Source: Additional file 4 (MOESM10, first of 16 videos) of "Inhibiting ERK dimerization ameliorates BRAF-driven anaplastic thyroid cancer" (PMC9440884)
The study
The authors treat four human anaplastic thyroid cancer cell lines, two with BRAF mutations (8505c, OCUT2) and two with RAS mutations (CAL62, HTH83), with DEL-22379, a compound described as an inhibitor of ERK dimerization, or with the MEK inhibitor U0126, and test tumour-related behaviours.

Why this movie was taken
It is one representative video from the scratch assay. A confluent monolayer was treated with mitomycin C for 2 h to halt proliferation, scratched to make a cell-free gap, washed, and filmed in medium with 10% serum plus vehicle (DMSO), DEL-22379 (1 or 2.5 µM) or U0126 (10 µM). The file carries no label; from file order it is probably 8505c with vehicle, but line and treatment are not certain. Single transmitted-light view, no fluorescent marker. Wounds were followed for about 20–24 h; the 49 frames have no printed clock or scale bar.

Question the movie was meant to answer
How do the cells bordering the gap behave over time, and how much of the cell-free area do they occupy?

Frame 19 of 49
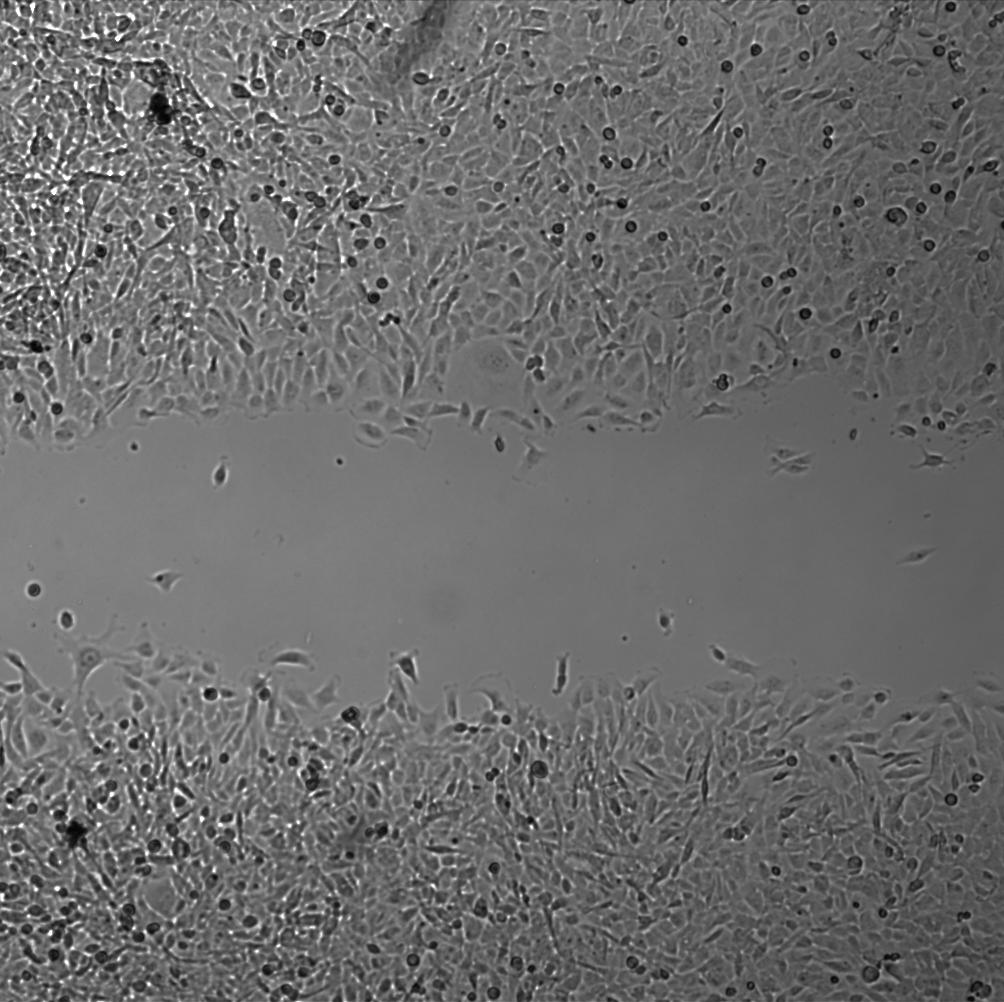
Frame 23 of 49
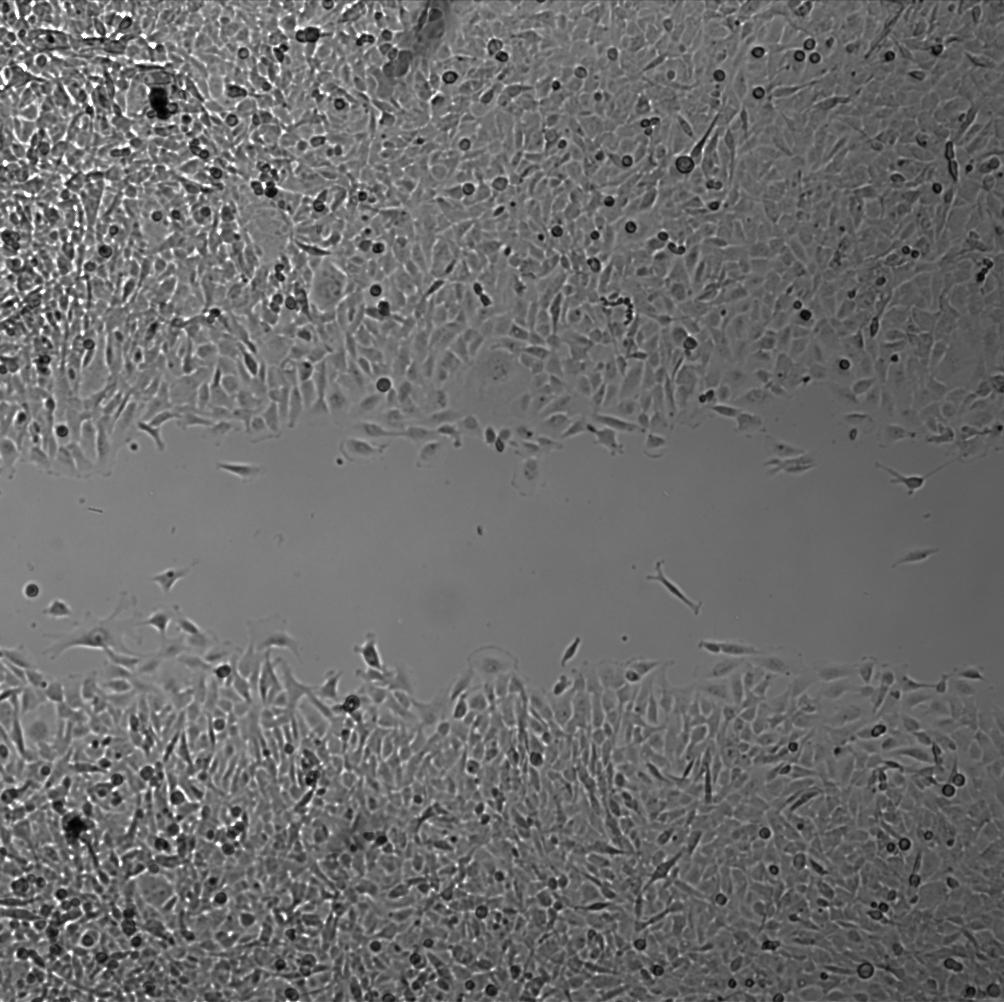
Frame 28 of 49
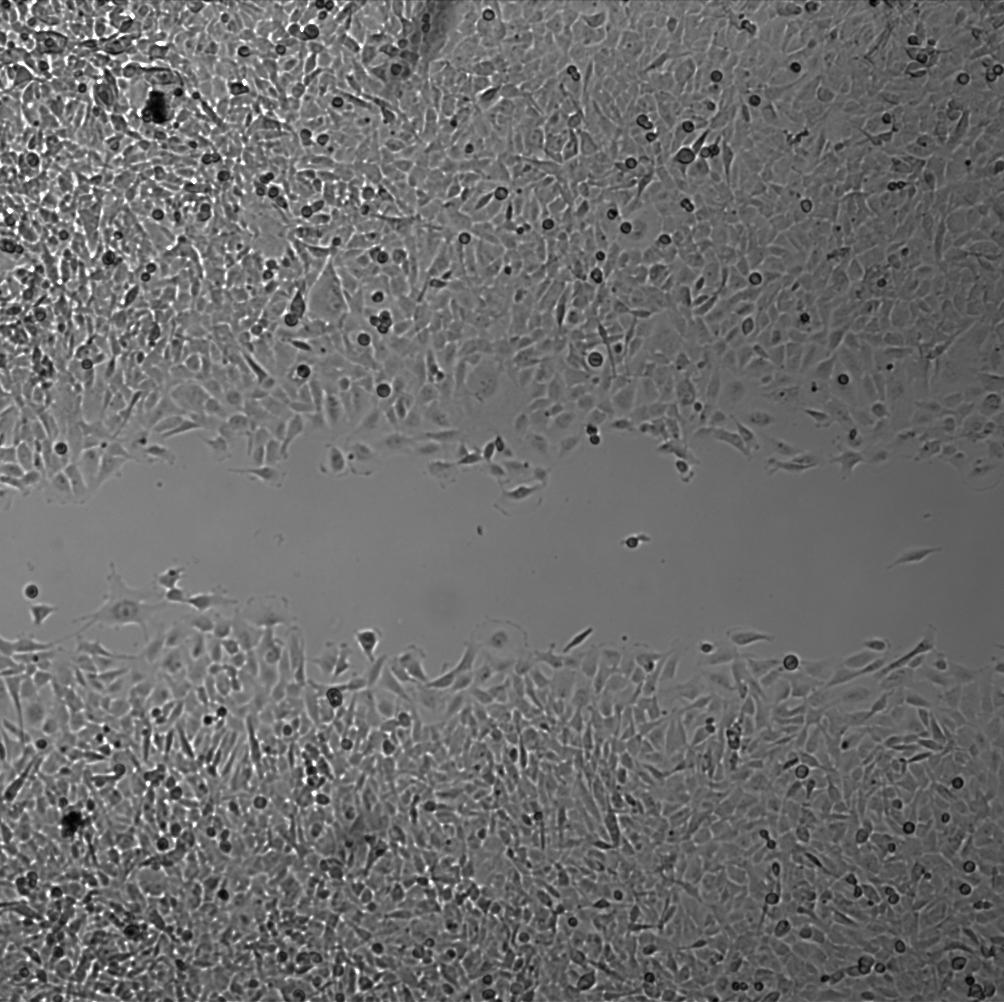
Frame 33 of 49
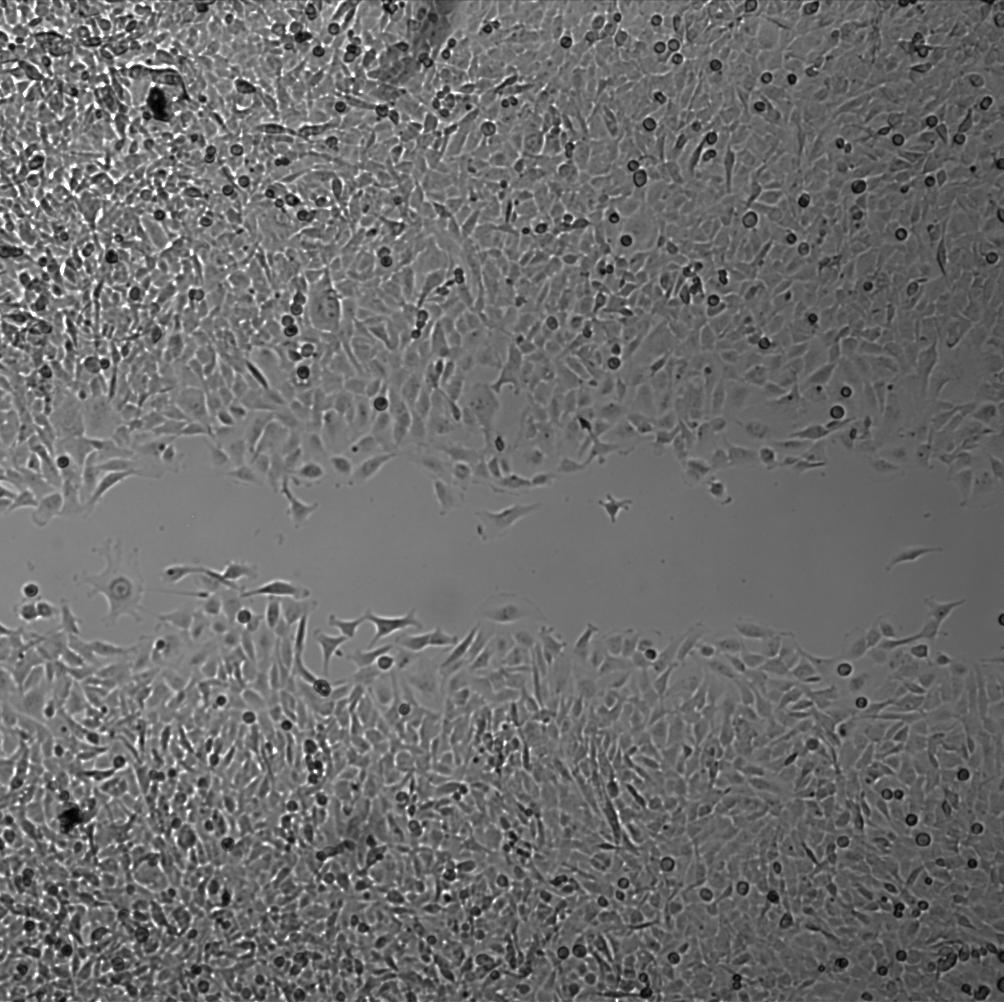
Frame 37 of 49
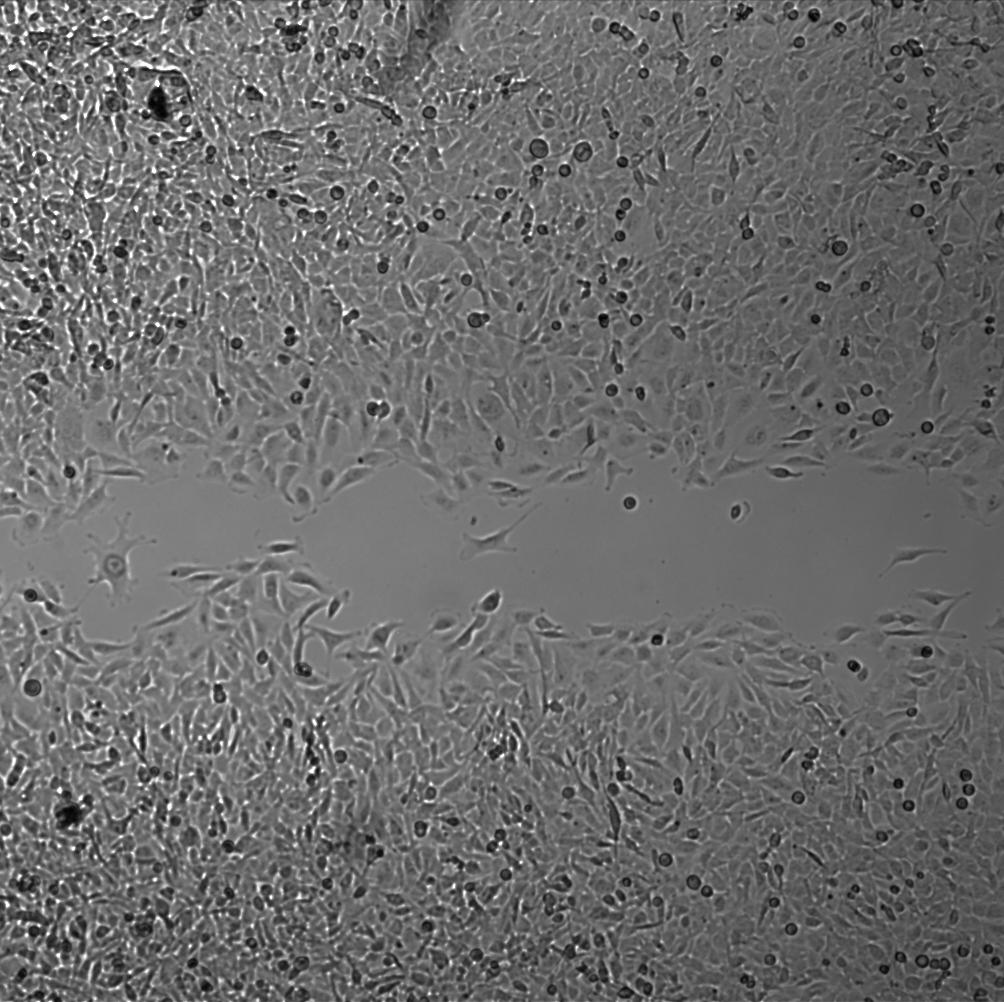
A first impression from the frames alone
A poorly polarised lone cell may become the first directed crosser after touching the sheet. Seen: for about 25 frames this cell rounds and re-extends along changing axes with little net travel. The upper front reaches it around frames 27-28 and it stretches along the edge. From about frame 31 a cell at essentially the same spot extends a broad front, trails a tail, detaches (33-35) and reaches the opposite tongue by about frame 37. It covers at least as much distance across the gap in those few frames as the lone cell covered net in the previous twenty-four. My notes treated the crosser as a separate edge cell and suggested the rounding cell stood clear elsewhere, but position continuity favours one cell. Inference: contact may have imposed a lasting front-rear axis that persisted after detachment, for example through contact inhibition of locomotion or junction-based Rac polarity. Recovery from scratch damage, or a swap with a neighbour (frames 26 and 30 are not shown here), could also explain it.

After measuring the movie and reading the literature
One stray cell crosses after meeting the sheet
One stray cancer cell in a scratch wound was caught by the advancing sheet and then crawled straight to the other side, but it was the only one of eight stray cells or groups seen to be touched that crossed, and cells from the sheet itself set off just as directly.

First, what is missing or negative. The claim that contact gives a lasting axis needs many lone cells followed before and after contact, plus Rac or cadherin tests. The second cannot be done in unmarked movies. The first, counted by eye, went against it: 1 of 8 contacted lone cells or groups crossed (main 1 of 5; MOESM11 0 of 3). MOESM12 shows an edge departure with no isolated phase seen; MOESM13 and 14 were not testable.

The identity part holds. In consecutive frames the lone cell stretches along the upper edge at 28, sits below two distinct sheet cells at 29, fans a lamella into the gap and is free by 36. It flattens against the lower tongue at 37 and joins it.

The contrast is softer than described. Over frames 1-27 the cell travelled 226 px for 46 px net, but this averages over runs of 43 px (frames 4-9) and 66 px (16-25), both about 0.85 straight. After contact it ran 73 px in seven frames, straightness 0.91. Against an ordinary reading, that beats its best earlier seven-frame window (53 px), and a walk resampled from its own earlier steps gives such a run in 1.4% of simulations. So this cell probably did change, but it was chosen after the event and the null kept no turn-to-turn memory.

It was not the first directed crosser. A cell left the lower sheet around frames 13-15, moved 89 px in seven frames and was near the upper front by 33. Two upper-edge cells detached at about the same time as the focal cell, one running 56 px in seven frames, one drifting. Directed departure thus occurs here without an isolated phase in view.

Memory after detachment cannot be judged: a tail thread persists at 35 and the cell turns by 37. While it is attached, free space on one side is enough to explain the outward lamella (inference). General recovery with time is weakly opposed by one untouched lone cell that stayed put.

The source paper measures only wound area at 0 and 20 h. The nearest opened paper already shows that isolated neural crest cells protrude randomly and that contact, even transient, promotes polarity or directed movement; cadherin switching controls it. Individual detachment into scratch gaps is described for untreated thyroid cancer cells. What is left as new is one unperturbed example.

Verdict: a correctly linked cell, most likely ordinary edge-cell departure; contact-imposed polarity is plausible but untested.

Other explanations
(1) Contact imposes an axis that outlasts detachment (contact inhibition of locomotion, Rac polarity): about 15-20%. Seen: outward lamella within a frame or so of contact, then a straight run. Against: 7 of 8 contacted lone cells or groups did not cross; one of these, near (75,640) in main, edged away by some tens of px first and was then incorporated, which is weakly for the rival. A tail thread still reaches toward the edge at f35 and the cell turns parallel to the tongue at f37, so only one or two untethered frames exist in which memory could show. Needed and not possible here: many contacted cells followed after detachment, Rac reporter, cadherin blockade.
(2) Chance run of a persistent walker: about 10%. For: pre-contact runs of 43 and 66 px. Against: 1.4% in resampling, though that null did not keep turn-to-turn memory and the cell was picked after the fact.
(3) Recovery from scratch damage with time: weak. The cell was spread and moving by f3 and ran at f4-9; one never-contacted lone cell near (915,555) stayed put all movie. That is a single control cell, possibly just immobile.
(4) Swap with a neighbour: under 5%, as far as the frame interval allows.
(5) Stage drift: excluded for sampled frames 1-21, not measured later; background marks near the cell keep their place in f24-35.

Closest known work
Nearest: PMC2913244 (opened), neural crest: isolated cells make many small unstable protrusions in all directions; contact gives large stable outward protrusions and Rac1 polarity via N-cadherin; transient contact partly restores directed chemotaxis. Same: the proposed mechanism. Differs: neural crest with Sdf1. Left as new: one unperturbed example in a thyroid cancer scratch wound.
PMC4552721 (opened): E- to N-cadherin switch lets cells repolarise away from a contact and disperse. Same: departure after contact. Differs: neural crest, with force and Rac measurements.
PMC10720445 (opened): untreated 8505C/TPC-1 control cells detach individually into the scratch gap. Same: tumour type and detachment. Differs: no tracking of a pre-isolated cell.
PMC7996888 (opened): abstract states that contacts make motion persistent compared with a free single cell; scratch-wound tracking.
PMC3773336, PMC4761371 (not opened; openings only): collision assay and review of contact inhibition of locomotion.

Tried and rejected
Patch-correlation drift estimates on cell-covered regions failed because cells move through the patches; replaced by fixed particles in the gap. Dark-threshold tracking of small dots failed. Automatic tracking of the lone cell works only to f26; later positions are hand placed, hence the 4 px noise test. Front detection works only until the two sheets bridge at about f37. Comparison cells were read by eye from crops, error a few px. The count of 8 contacted lone cells or groups is by eye on sampled frames, mixes single cells and groups, and their speeds before and after contact were not measured. No persistence-preserving null was run.

